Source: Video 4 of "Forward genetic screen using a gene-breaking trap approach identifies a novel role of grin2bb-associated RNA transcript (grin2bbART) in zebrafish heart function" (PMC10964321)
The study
The authors insert a gene-breaking transposon carrying a GFP reporter at random into the zebrafish genome, raise lines (pGBT-PX), and examine F2 embryos by eye for visible differences. One line, called bh here, is studied in detail.

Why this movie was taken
To view the heart in a living embryo of this line. The cut-off printed label reads "...8hpf pX 24F2 side mu...", probably 48 hpf, line pX 24, F2, side view, mutant (putative bh-/-). Orange-red signal is probably RFP driven by the heart-specific myl7 promoter (Tg(myl7:RFP)), marking heart muscle. Single panel; printed V = ventricle, A = atrium. 205 frames; frame interval and scale not given. No wild-type embryo is visible in the frames supplied.

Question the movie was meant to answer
What do the size, shape and movement of the heart chambers look like in this embryo at this stage?

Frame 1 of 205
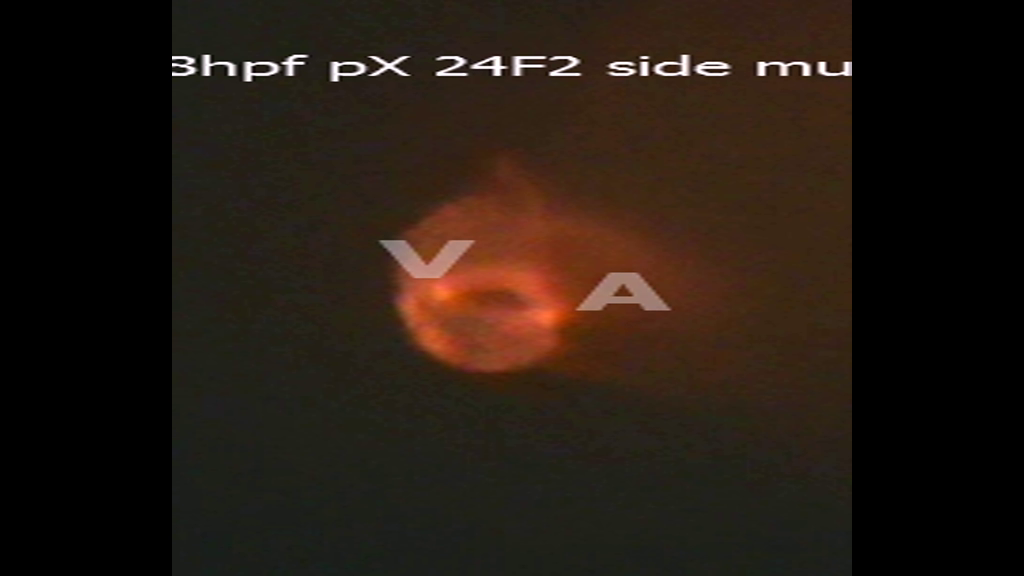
The embryonic zebrafish heart is a muscular tube divided into two chambers. In normal embryos at about 48 hpf, the tube has looped and the chambers have ballooned. Pacemaker cells at the venous inflow start each beat, and excitation crosses the atrium, slows at the atrioventricular canal, then spreads through the ventricle. Blood is therefore pushed from atrium to ventricle to outflow tract. Each wall is thin cardiac muscle around cardiac jelly and an endocardial lining; only the muscle should carry the probable myl7:RFP. The question is how disrupting bh with the transposon affects chamber form and beating in this putative mutant.

Here the heart muscle has formed and expresses the reporter. The ventricle, next to V, is probably the compact, rounded chamber: its wall is brightest along the rim, where muscle is seen edge-on, and the dimmer centre probably includes unlabelled lumen. A bright spot on the side facing A may be muscle near the atrioventricular junction. The atrium is only a diffuse glow beyond it, probably deeper or out of focus, and the faint peak above the ventricle could be outflow tract. One frame cannot give the beat phase, and without a wild-type heart or scale, I cannot call either chamber abnormal in size.

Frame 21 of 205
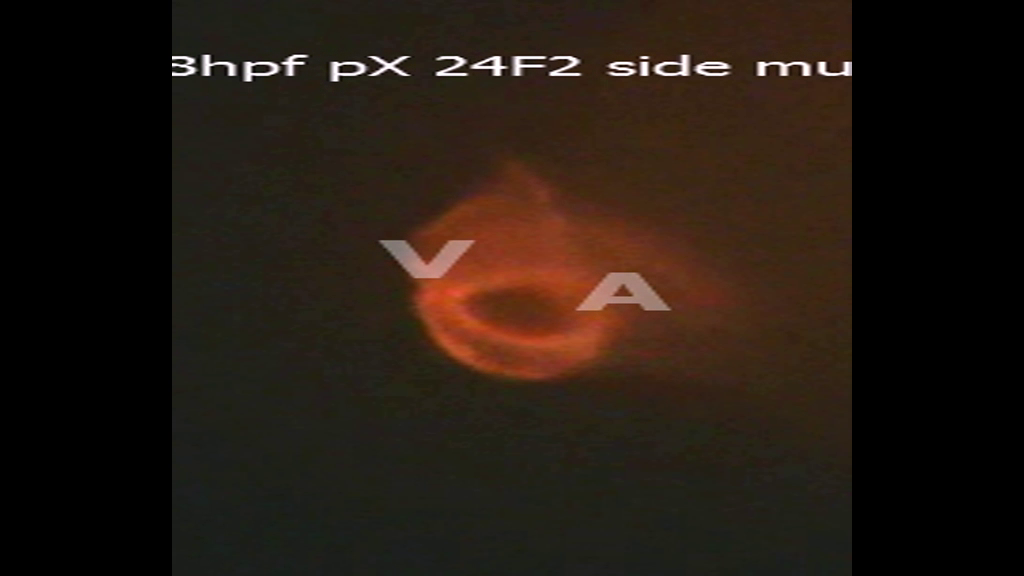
The ventricle finishes a contraction, then relaxes and fills. Until about frame 6 its lower curve rises and its atrial end draws in. From then on both creep outward, and the atrial end moves fastest in the last frame. A narrow, unlabelled slit opens steadily into a broad oval edged by bright muscle. This oval is probably the lumen with its cardiac jelly and endocardium, none of which should carry the reporter. As cardiomyocytes clear calcium and their sarcomeres release tension, incoming blood could stretch the wall, though no blood cells are visible to prove inflow.

The free wall does not expand: it moves inward, toward the atrium, by about frame 8 and stays there. The whole ventricle therefore shifts toward the atrium as it relaxes, and rocking or rotation may add to the apparent opening. The atrium's far side is somewhat clearer, but whether it is contracting cannot be read. I correct my first note: the dim lower area is probably wall seen face-on, and the bright spot belongs to the muscle edge around the oval rather than clearly to the atrioventricular junction.

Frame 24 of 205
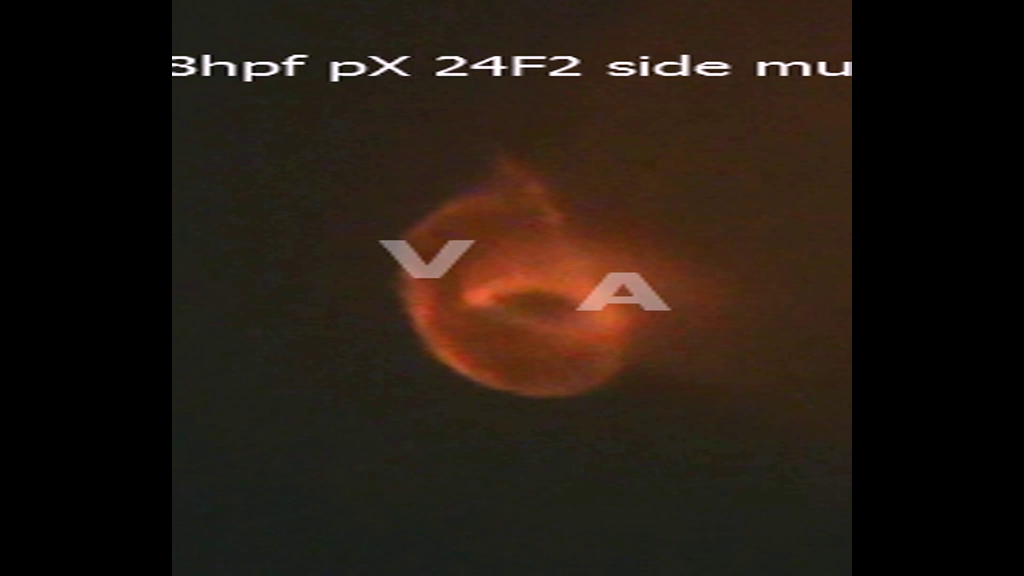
The ventricle is filling, and its muscle wall stretches as it relaxes. It expands on all sides, mostly over the first two frames: the atrial end travels furthest, the lower curve drops, and the free wall moves outward less. The wall seen face-on grows dimmer while the rim sharpens, as expected if the same labelled cardiomyocytes spread over a larger, thinner shell.

The oval does the opposite: it narrows to a slit under a bright muscle edge while the dim crescent between it and the outer wall widens. This corrects my last note: the oval is probably not the main ventricular lumen, which more likely lies within the crescent. The oval could be the atrioventricular canal, narrowing as the atrium empties, or a gap enclosed by the looped inner curvature. Rotation could also foreshorten it.

Atrial contraction probably drives the filling, because the upper border of the atrial glow draws inward and the glow brightens beside the ventricle over the same frames, though its outline is blurred. Whatever bh loss does, this ventricle still expands quickly.

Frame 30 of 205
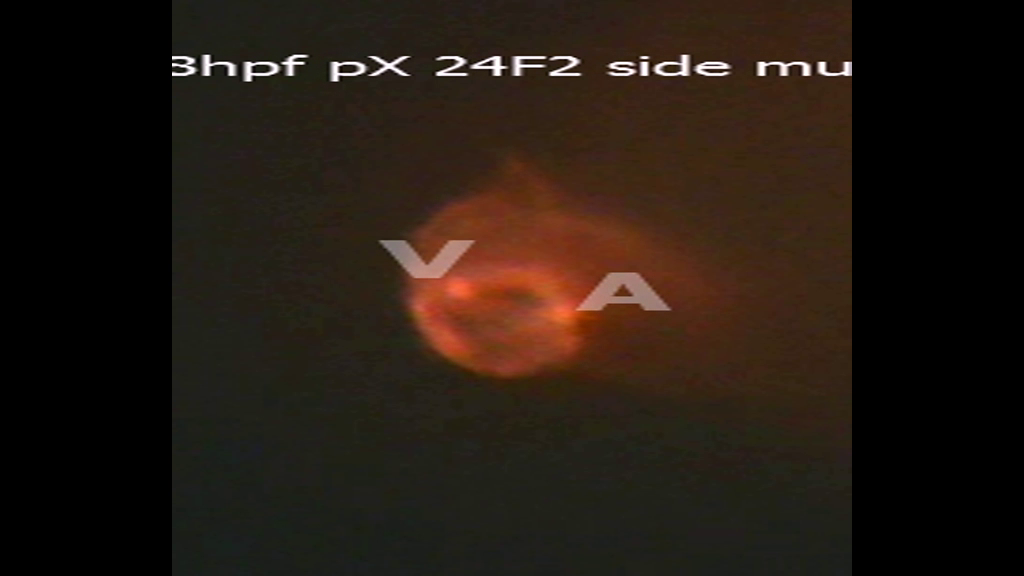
The ventricle switches from filling to contraction. It stays near full size until about frame 26, when its atrial end, already edging back, begins to pull inward; the lower curve follows from about frame 28, and the chamber shrinks through the current frame. The muscle brightens across rim and face, as expected when calcium release shortens the cardiomyocytes and packs the same reporter into a smaller, thicker shell. Shortening is uneven: the atrial end travels far more than the opposite wall, and the region below the outflow peak hardly moves. That could reflect the direction of the contraction, rotation, or a tethered outflow end.

Meanwhile the glow beyond the ventricle spreads outward, so the atrium is probably refilling, which fits alternating chambers, though its edge is blurred. The oval gap vanishes as contraction begins and a dark slit returns as the ventricle shrinks. A gap in the inner curve would fit, but the slit does not exclude an atrioventricular canal: only its muscle would be labelled, and before valves form the normal canal lets much blood flow back (PMC2773122). Ejection itself is not visible.

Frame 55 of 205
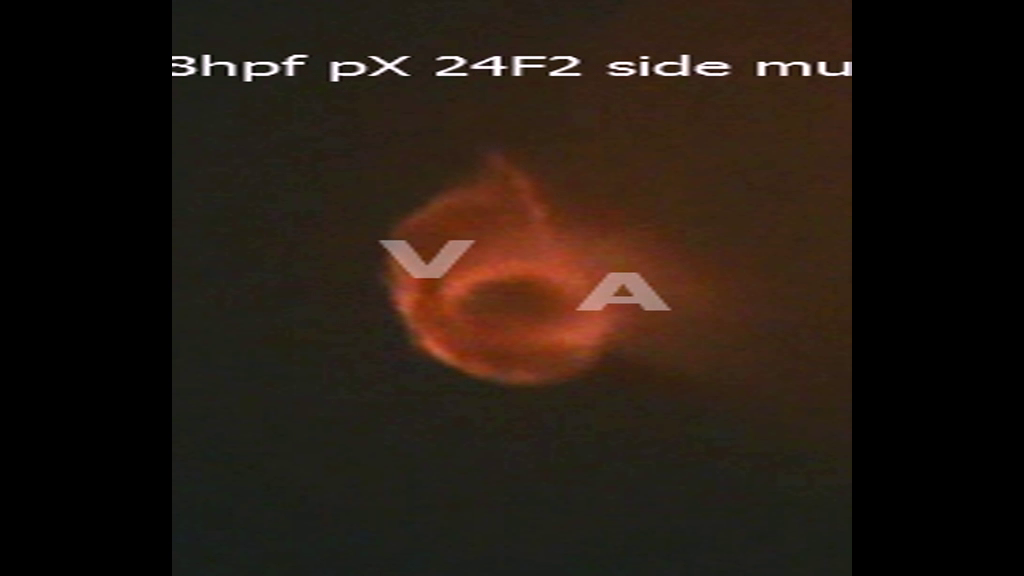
The ventricle finishes contracting, refills slowly, then expands abruptly as the next beat begins. Its lower wall is highest around frames 34–38, probably end-systole, and creeps outward until frame 51. By frame 55 the free wall and atrial end have jumped outward, and the face has dimmed behind a thin rim as labelled muscle is stretched.

The slow phase is probably elastic recoil and passive inflow; the jump is probably driven by atrial contraction. The atrial glow stays broad until frame 51, then draws in and brightens beside the ventricle. That strengthens the alternating-chamber reading, although the atrial edge is still blurred. The rapid expansion seen before frame 24 recurs about 30 frames later, roughly one cycle, but without a frame interval I cannot call the rate slow.

The oval keeps widening during slow refilling, inside a nearly complete muscle ring. A simple inner-curve gap explains this less easily than I suggested, so an atrioventricular canal seen obliquely remains possible.

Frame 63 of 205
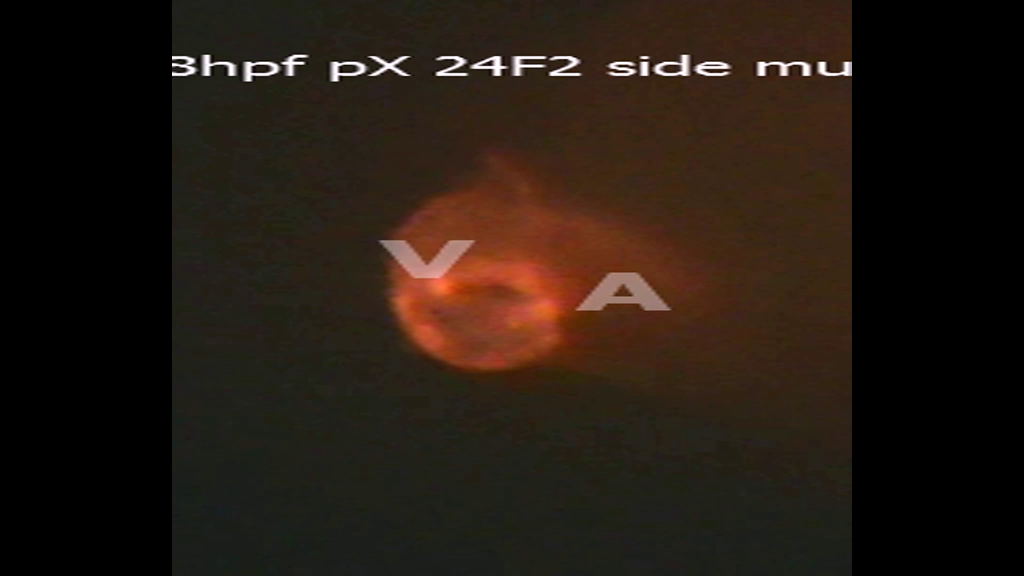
The ventricle completes its late filling, then contracts again. Its lower wall edges outward until about frame 58 and stays there through 59. From frame 60 the atrial end pulls inward and the lower curve rises, while the face brightens as labelled cardiomyocytes shorten and crowd together. The outflow side again barely moves, so the uneven shortening is a repeatable feature of this beat in this view. The atrial glow spreads outward at the same time, which suggests the atrium is relaxing as the ventricle ejects.

The current state closely matches frame 30, giving a cycle of about 33 frames and suggesting that excitation still reaches the ventricle regularly, though two beats are a small sample.

The oval's lower lip fades at full expansion, and its interior merges with the dim crescent. That weakens my view that these are separate spaces: the lip may be a fold of ventricular wall that flattens on filling. Bright spots at both ends of the upper edge are probably folded muscle seen edge-on.

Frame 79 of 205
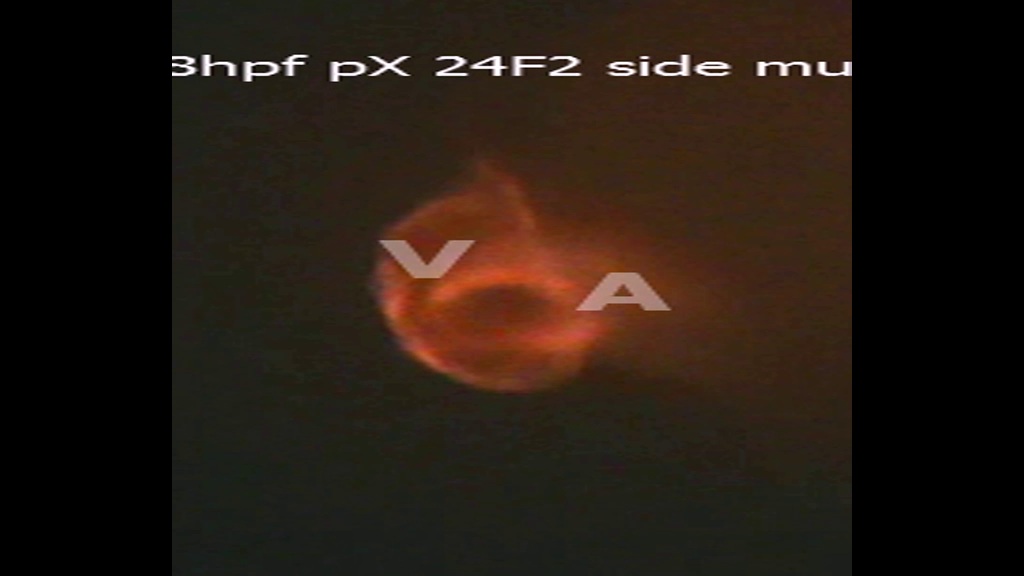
The ventricle finishes ejecting, relaxes slowly, then fills abruptly, but this time sooner. Its lower wall is highest around frames 66–70 and creeps outward until frame 76. By frame 79 the free wall and atrial end have sprung outward, and the muscle below the outflow peak has thinned to a rim around a dim interior, so this region does stretch during filling. The atrial glow stays broad through frame 76, then draws in beside the ventricle, again fitting an atrial contraction that drives the jump.

The previous jump came between frames 51 and 55, so this gap is only about 24 frames. That corrects my suggestion of a regular 33-frame cycle: slow refilling was cut short, perhaps by an early pacemaker beat. Uneven frame capture explains this less well, because the slowly opening oval had reached only about half its previous size when the jump came, as it should if relaxation truly had less time.

The oval's lower lip returns as a sharp band at end-systole and blurs on rapid filling, which favours a fold of wall, though an atrioventricular canal seen obliquely remains possible.

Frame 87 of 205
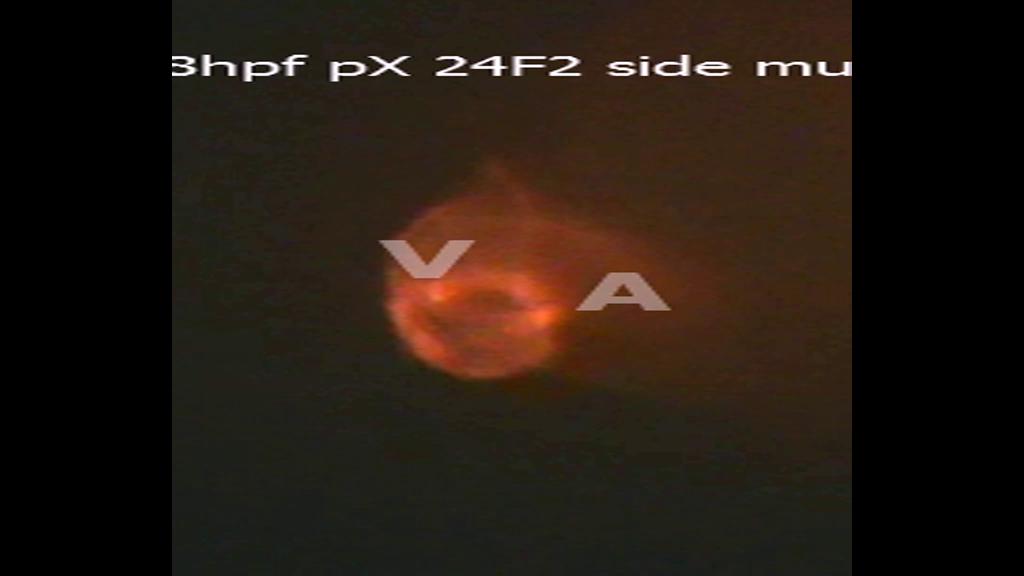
The ventricle tops up, then contracts early, so the shortened beat is a complete one. Its atrial end reaches furthest out around frames 80–83 and its lower curve around 82. From 83 the atrial end pulls in and the lower wall rises, and by 87 the labelled cardiomyocytes have shortened and crowded into a smaller, brighter shell. The atrial glow spreads outward again, probably as the atrium relaxes and refills.

Contraction begins about 23–24 frames after the previous one, against roughly 32 before, yet it again follows rapid filling by several frames. That fits an early impulse that started upstream, in the atrium or pacemaker, and still crossed to the ventricle; an early ventricular beat would not explain the filling jump coming early too.

The oval's lower lip disappears as filling ends, leaving one dim space, and a dark slit returns between bright ends during contraction. This repeats the previous beats. Folding wall would do this, with rotation probably contributing, but so could canal muscle that tightens as the atrium finishes emptying.

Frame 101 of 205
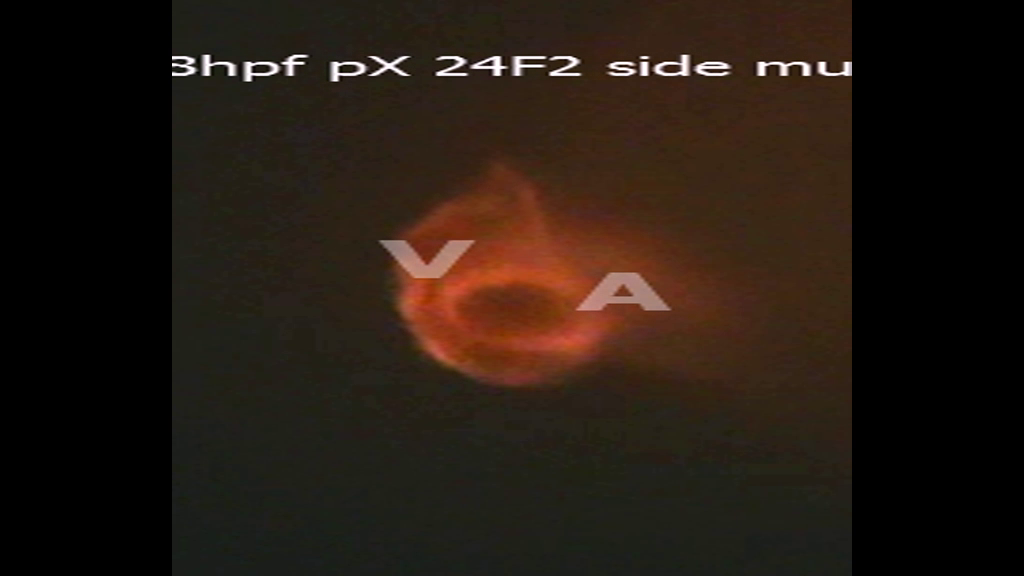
The ventricle completes ejection, rests, then is abruptly filled again. Its lower wall is highest around frames 92–94, when the labelled cardiomyocytes are most crowded and the bands sharpest. Through frame 99 the lower wall creeps outward and the atrial end extends, but the free wall drifts inward, so width barely changes. This phase is therefore largely a shift or rotation of the chamber, and with so short a rest passive refilling adds only about a tenth of the total widening, against about a third in the longer rest before frame 53. By frame 101 both ends have sprung outward and the face has thinned to a rim, while the broad atrial glow has gathered beside the ventricle. Most visible filling in this beat thus probably depends on atrial contraction.

This jump comes about 23 frames after the last, so the shorter cycle has repeated. That weakens my single early-beat idea: the pacemaker may have sped up. The oval was again far less open before the jump than in the long cycle, which argues against dropped frames.

The oval enlarges with the jump and keeps its lower lip, so an atrioventricular opening remains as plausible as a fold.

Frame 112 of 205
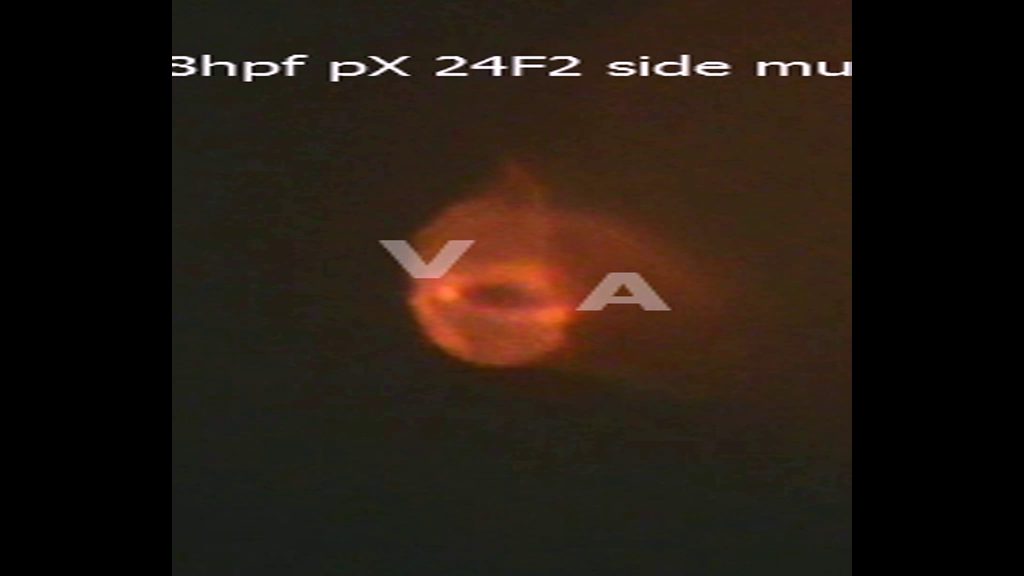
The ventricle receives the last of its filling, then contracts. Through about frame 103 its lower curve and atrial end are still moving outward. By 105 the atrial end has begun to draw in, and from about 106 to 112 the lower wall rises and the face brightens as labelled cardiomyocytes shorten and crowd together. Meanwhile the atrial glow spreads away from the ventricle, and a faint arched outer edge emerges. This is the clearest sign yet that the atrium refills while the ventricle ejects.

Contraction starts roughly 22 frames after the last, close to the previous 23. The shorter rhythm is therefore holding, and the first long cycle now looks like the exception, probably a pause. Contraction again trails rapid filling by about five frames, consistent with preserved atrioventricular delay.

The oval narrows before filling ends, stays closed through the first half of contraction, and reopens as a slit only around frames 109–110. An atrioventricular canal squeezed as the atrium finishes emptying could do this, since only its muscle is labelled; folding or rotating ventricular wall remains possible too.

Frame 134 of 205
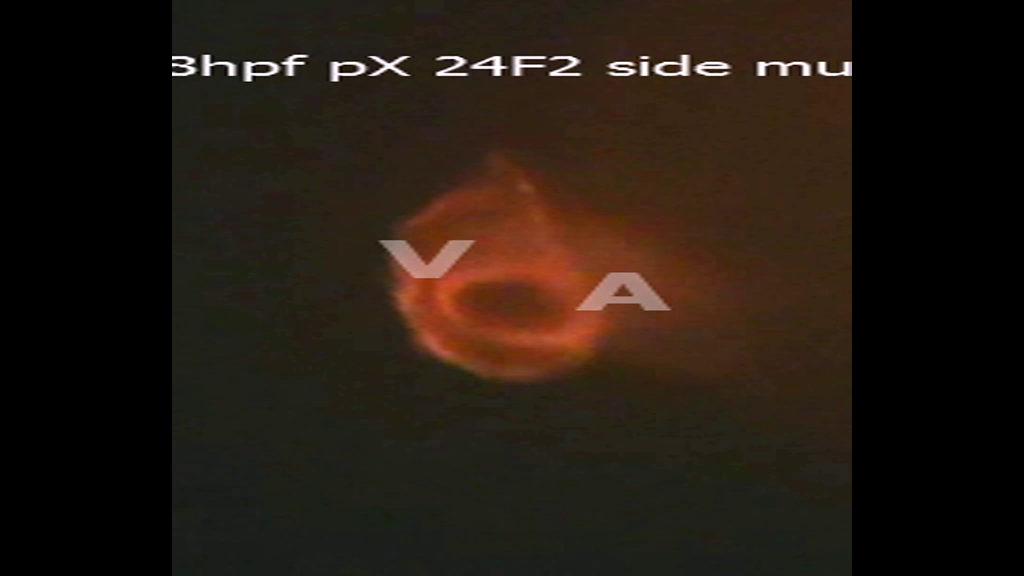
The ventricle relaxes through a long pause, then fills abruptly. Its lower wall is highest around frames 112–116 and creeps outward to 130. The free wall first drifts inward, then from about 123 both ends spread apart, so passive filling probably contributes here alongside rotation. By 134 the ends have sprung outward and the face has thinned, while the atrial glow, broad through 130, has gathered beside the ventricle, again fitting an atrial push.

This jump comes about 30–35 frames after the last, so I was wrong that the shorter rhythm was holding: long and short cycles both recur. The extra time lies mostly in relaxation, with no sign of an unanswered atrial contraction during the pause. That favours irregular pacemaker firing over atrioventricular block, unless capture was uneven.

The oval opens steadily and, at the jump, has a complete muscle ring separate from the outer wall. A simple fold should flatten when stretched, so an obliquely viewed canal opening or inner-curve wall remains possible.

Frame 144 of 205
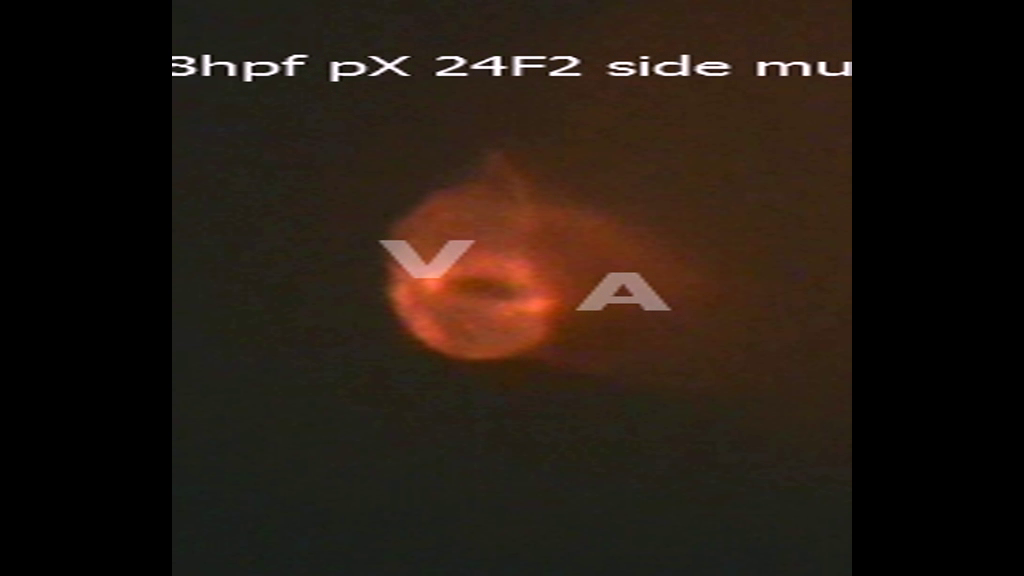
The ventricle tops up, then contracts, completing the long cycle. Its lower curve drops until about frame 138 while the face stays thin. By 139 the atrial end has begun to pull in, and through 144 the lower wall rises and the face brightens as labelled cardiomyocytes shorten. The atrial glow spreads outward with an arched upper edge, so the atrium probably refills.

Contraction starts about 33–34 frames after the last, against 22–23 for the short cycles, yet it again trails rapid filling by roughly five frames. A fairly constant delay across long and short cycles suggests steady atrioventricular conduction behind an irregular pacemaker.

The free wall barely moves, or shifts slightly away from the atrium, while the atrial end travels far, so shortening combines with rocking of the chamber.

The oval's ring does not persist: its lower lip closes up to the upper edge, fades at peak filling, and a dark slit reopens late in contraction. Folding or rotating wall would look like this, but so would a muscular canal tightening after the atrium empties.

